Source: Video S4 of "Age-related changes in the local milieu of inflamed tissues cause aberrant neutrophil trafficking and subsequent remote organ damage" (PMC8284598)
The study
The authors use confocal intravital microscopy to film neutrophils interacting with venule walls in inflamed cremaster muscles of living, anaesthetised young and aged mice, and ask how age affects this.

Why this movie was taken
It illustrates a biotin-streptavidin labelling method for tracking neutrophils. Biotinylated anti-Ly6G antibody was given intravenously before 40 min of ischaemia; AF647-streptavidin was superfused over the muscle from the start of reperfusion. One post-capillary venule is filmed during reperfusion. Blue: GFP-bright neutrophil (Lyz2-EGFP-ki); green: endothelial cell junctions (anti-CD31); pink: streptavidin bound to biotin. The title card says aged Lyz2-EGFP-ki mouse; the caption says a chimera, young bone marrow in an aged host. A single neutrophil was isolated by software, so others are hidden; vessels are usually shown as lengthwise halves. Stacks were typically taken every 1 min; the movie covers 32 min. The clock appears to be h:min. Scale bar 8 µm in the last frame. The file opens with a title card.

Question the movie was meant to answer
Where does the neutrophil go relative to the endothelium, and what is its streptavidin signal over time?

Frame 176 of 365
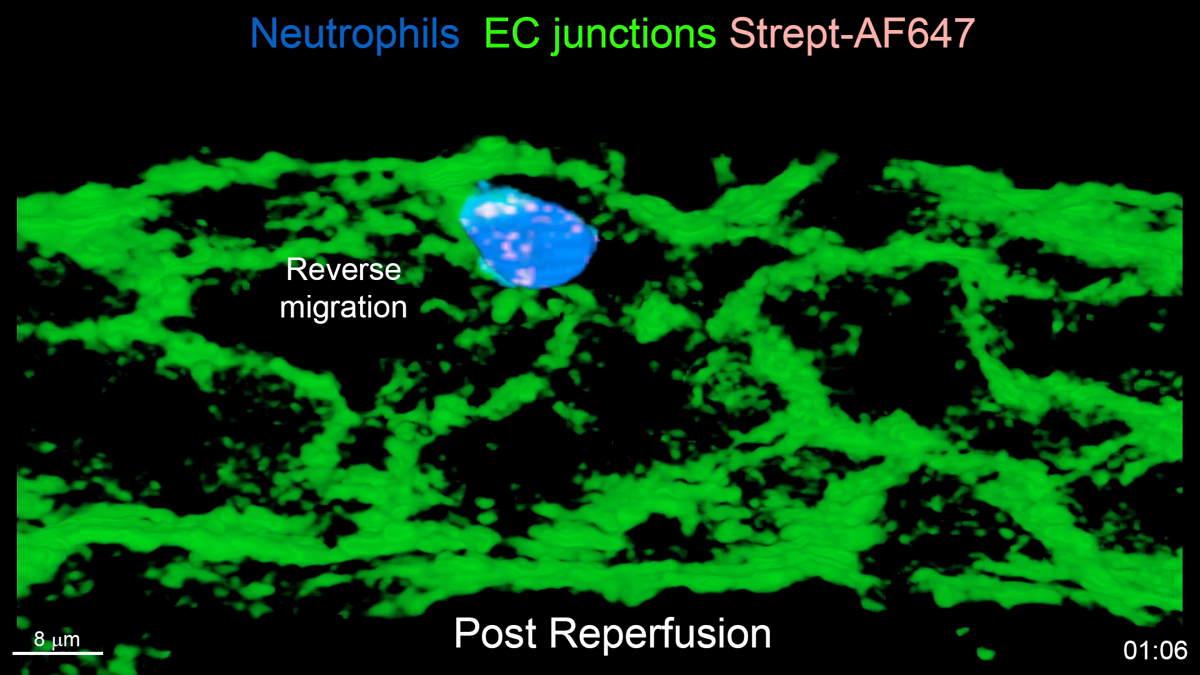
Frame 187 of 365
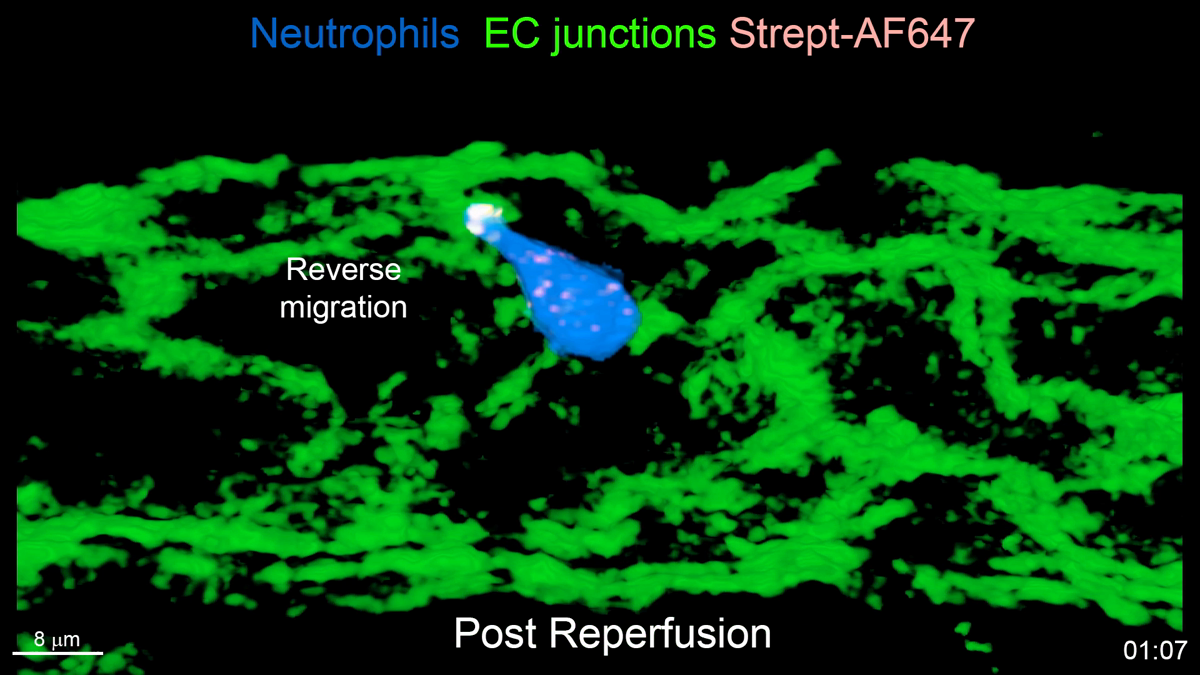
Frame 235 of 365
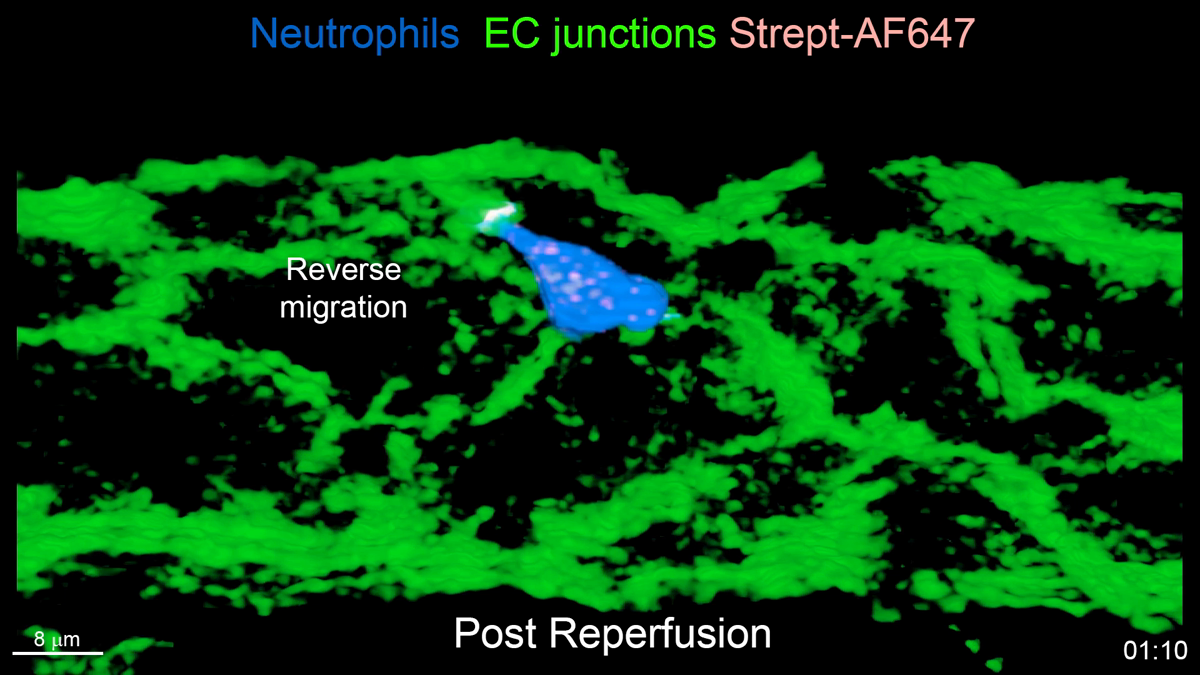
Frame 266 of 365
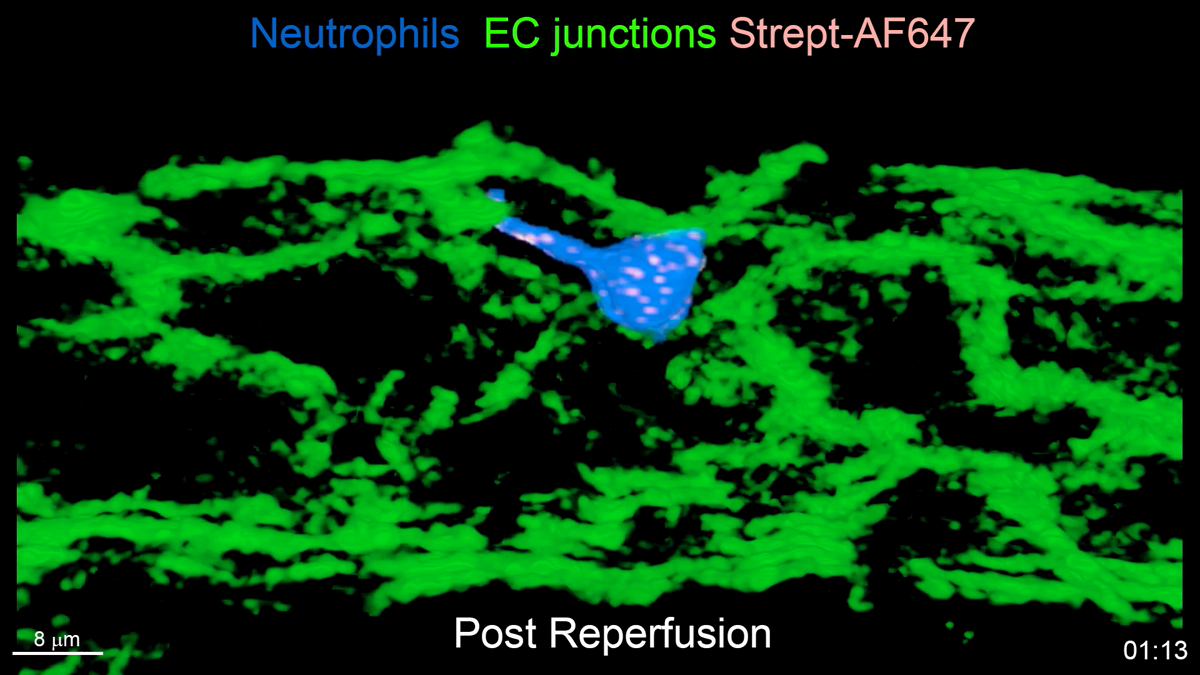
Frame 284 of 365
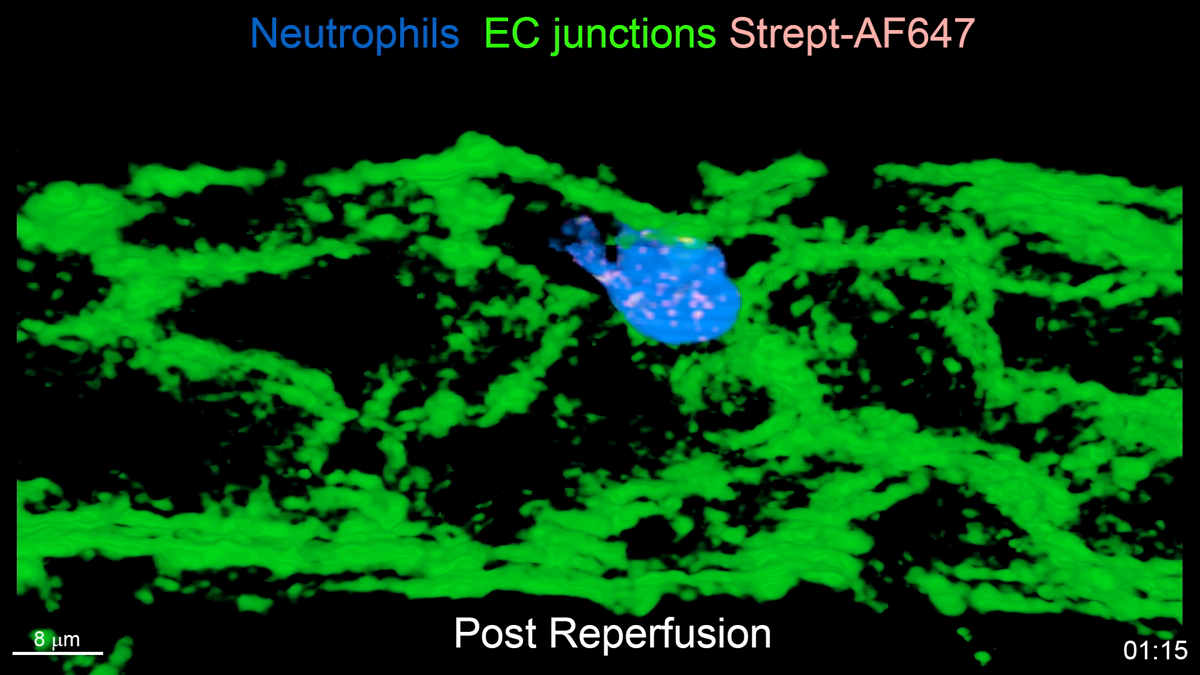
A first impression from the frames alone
The rear stays tethered for about 7 min while the body has already moved off: release may be the slow step of reverse TEM. Seen: from 1:07 the body lies toward the midline and then moves along the vessel, while a neck and tail about 2 µm wide still reach the same wall site. The body turns and advances several micrometres before the tail draws in between 1:14 and 1:16. In one view at 1:13 (frame 261) the tail is not displayed, but it returns. Known: delayed uropod release is described for outward migration. Inference: in the reverse direction the rear may be held by basement membrane, pericytes or a junctional pore, so exit is two steps (fast emergence, slow release). This bears on the question because a cell can look luminal while still partly in the wall and still exposed to streptavidin.

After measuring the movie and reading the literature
Returning neutrophil trails a slow-releasing tail
In one filmed neutrophil climbing back from the vessel wall towards the bloodstream, the body moved out within about two minutes while a thin tail kept reaching back towards the exit site for roughly five to six minutes.

The tests that would settle this - a side view, basement-membrane and pericyte labels, perturbation, many events - cannot be run on a fixed-angle rendering of one cell. The thin tail occurs in 1 of 3 filmed reverse-TEM events.

A neutrophil under the endothelium of an aged-host venule returns towards the lumen. Between the stacks starting at frames 176 and 187 it goes from a compact body at the wall to a teardrop lying towards the midline. A neck 1.5-2.5 um wide still reaches the wall. The body then travels 8.1 um while the tip slips 3.5 um; the span goes from 12.6 um, dips to about 10, rises to 15-16 and collapses to 5.3 um at frame 295. CD31 barely drifts. The frame-187 stack is frozen for 43 frames while the clock runs on, and Figure 5E dates it 69 min, so the tail lasts about 5-6 min. Its absence at frame 261 is best read as a one-stack drop-out.

Is the tip in the wall? As a proxy I measured CD31 tint over cell pixels. Near the exit site it is 17-64% in stacks 187-248, against about 1% or less on the body; by 266-275 it is 3% or less. I infer a junction-associated rear for about four minutes, then a freer trailing tail. One of two contact controls failed (3.7%), and overlap in projection could mimic embedding.

Other movies are mixed. In Video S2 the body is mostly luminal from about 24 min, yet a part overlapped by the junction persists to about 42 min; it also re-expands, so it oscillates. Video S3 shows only a short shrinking remainder. The forward movie S1 also has a rear lobe at the junction, so this is not specific to reverse migration. The paper's normal TEM takes about 6-7 min, so the reverse tail is not unusually slow.

The paper prints the teardrop in Figure 5E but, in the passages found, neither mentions nor times the tail. Late uropod detachment is established for outward migration (PMC10431918), and elongated luminal and sub-endothelial tails are described. Earlier work from this group showed staged re-entry, labelling of partly breached cells, and rapid detachment once luminal. Two key older papers could not be opened.

Verdict: late rear release is seen in one reverse event. That it is the slow step, that basement membrane or pericytes hold it, or that it prolongs labelling is untested; near-site streptavidin falls in this period. A new case of a known kind, of modest interest.

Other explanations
(1) Tail merely adheres to the luminal face throughout. Against: CD31 tint at the tip 17-64% at 187-248 versus about 1% on the body. For: almost no tint at 266-275; projection overlap alone could tint the tip if a CD31 strand lies in front. About 20% for the whole period; about 50% for the last 2-3 min.
(2) Isosurface/rendering artefact or another cell's fragment. For: drop-out at 257, detached dots at 248/266, single-cell masking. Against: continuous neck in 5 stacks, consistent slow tip path, same isolated shape in Figure 5E. About 7%.
(3) Ordinary uropod of a polarised crawling neutrophil, bright because label collects at the rear; no special tether. Hard to separate from the leading account; a bright rear cap returns once the cell is clear of the site (304). About 35% that nothing beyond this is needed (overlaps with the leading account).
(4) Membrane left behind at the wall (dot at 248 and 266). Absent at 275; about 10%.

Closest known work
NEAREST: PMC10431918 (opened, passages read): delayed uropod detachment and elongation of extravasating neutrophils at the basement membrane, accelerated by a CD31 agonist. Same: late rear release. Differs: outward direction. It cites Hyun 2012, which I tried as PMC3409502 but is not in the collection.
PMC13694715 (opened, passages): GPR84/Tre1 loss gives elongated tails on the luminal face, in the sub-endothelial space and perivascularly; WT luminal tethers also counted, 35% at least one cell body long. Same structure; not tied to reverse TEM in passages read.
PMC4504024 (opened, passages): I-R neutrophil sub-EC at 2 min, re-entering from 5 min, back in circulation at 13 min. Same direction, staged timing; no tail measurement found.
PMC7190919 (opened, passages): leading sub-EC protrusions label intensely and partly breached cells become streptavidin-positive; rTEM cells rapidly detach once luminal. Covers labelling of partly emerged cells and runs against a generally slow release.
PMC7753044 (opened, passages): reverse TEM in brain, no rear retention found. PMC8459396 (opened, passages): TEM durations in I-R; no reverse-direction rear retention found. Woodfin 2011 could not be opened.
LEFT AS NEW: timing and length of rear retention in one inward passage.

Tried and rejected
Exact 7 min dwell: rejected, the first clock reading precedes the stack's own time. Fixed tip: rejected, it slips 3.5 um. Vessel drift as cause: rejected. Real tail loss at frame 261: read as drop-out because the tail returns one stack later. General rule of fast emergence then slow release: not upheld by S2 (re-expands) or S3 (short). In S2, white values of 0-1 at stacks 410 and 436 are segmentation failures and were ignored, and the total cell area there varies, so its fractions are rough. Further streptavidin uptake through the tail: near-site bright pixels fall overall (608, 248, 457, 33), so no support. CD31-tint proxy: one of two late contact controls failed (3.7% at 284).

